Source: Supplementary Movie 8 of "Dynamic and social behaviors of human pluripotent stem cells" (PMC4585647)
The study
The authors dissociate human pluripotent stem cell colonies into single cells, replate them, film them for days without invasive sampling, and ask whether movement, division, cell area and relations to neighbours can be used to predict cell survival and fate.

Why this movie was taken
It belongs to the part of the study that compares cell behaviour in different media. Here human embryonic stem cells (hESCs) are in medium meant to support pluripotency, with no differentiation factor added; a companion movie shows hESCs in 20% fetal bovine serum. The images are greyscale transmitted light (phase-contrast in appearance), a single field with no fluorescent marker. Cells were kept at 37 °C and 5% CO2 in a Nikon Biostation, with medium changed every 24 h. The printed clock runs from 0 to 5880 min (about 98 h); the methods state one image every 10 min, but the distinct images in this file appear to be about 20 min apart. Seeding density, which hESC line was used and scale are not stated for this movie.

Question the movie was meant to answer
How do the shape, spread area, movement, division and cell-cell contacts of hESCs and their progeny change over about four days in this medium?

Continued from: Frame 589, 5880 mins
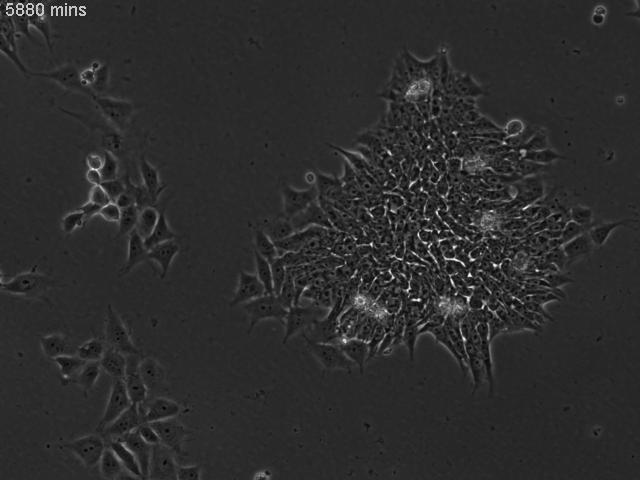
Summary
Dissociated hESCs rebuild epithelium by attaching, crawling, dividing and keeping some of the contacts they make. At clock 0, a few cells were spread among rounded bodies, some of them probably dead. Divisions began within the first 70 min, and by 740 min survivors were crawling and contacts often broke. Between 1390 and 2580 min, cells rounded, divided and re-spread, and many sisters separated, while a small group grew into a cohesive island through division and recruitment. From 2650 to 4440 min, groups gained cells by division and merger, compacted, fanned out and moved as units, exchanging cells at their edges. The left-hand pair became a lasting four-cell colony by 4750. Two solitary cells divided almost together near 5000. Two larger groups joined by 5210–5320, and their gaps filled by 5630–5690. By 5880, the large colony was a continuous sheet with a packed core and spreading margin. Load-sharing junctions, probably E-cadherin-based, opposing actomyosin-driven traction would explain this. After 5760 min, the printed times are too short for the change seen.

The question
The movie answers it partly. Shape and contact are clear: isolated cells switch between angular and spindle forms (2580, 4440), whereas colony cells become small and tightly bordered, with flatter, tapered cells at the edge (5880). Movement shifts from solitary crawling to collective reshaping, although solitary crawlers persist late (5100). Division is well supported by rounding, doublets and paired re-spreading at 30–90, 1390–1450, 2400–2460 and 4970–5020; daughters re-spread in about 20 min. Contacts range from brief touches (2620) to lasting merger (5320 onward). Spread area has no scale, though relative growth can be followed: the large colony grows about 2.3-fold between the images stamped 5800 and 5880. Only a few lineages can be followed, cells cross the field's edges, and late timing is unreliable, so population growth rates and pluripotency remain unresolved. The island and the upper-left rosette took in cells from more than one founder, so neither is purely clonal.

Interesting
First, a packed sheet and loose groups of flatter cells coexist at 5880. This could reflect group size and crowding, or cells leaving the pluripotent state; the authors list this movie as spontaneous differentiation into fibroblasts, but nothing in it reports fate. I am confident of the difference, not its cause. OCT4, NANOG, E-cadherin and lineage-marker staining, plus replating at matched densities, would separate these.

Second, sisters divide nearly in step. Sisters born at 70 min divided at 1420 and 1440, two born at 1420 divided at 2420 and 2440, and the presumed sisters from 3470 divided at 5000–5010, while a pair probably born near 3570 divided about 100 min apart. Cycle length varied between pairs, from about 17 to 25 h, more than within them, which suggests inherited timing. hESC sisters elsewhere tend to share G1 length, though many do not [PMC6782112]. Few pairs could be followed here; nuclear and FUCCI reporters would test it across many.

Third, the upper-right group held a ring-like compartment until about 4760 min and a haloed one again from about 4950, contracted abruptly by 4820, and its arm became beaded at 4900 and 5060, recovering each time. Vacuolation, an engulfed cell or reversible blebbing under contraction are possible. Recovery is clear, the mechanism isn't. Membrane and lysosome dyes, a live caspase reporter and ROCK inhibition could distinguish them.

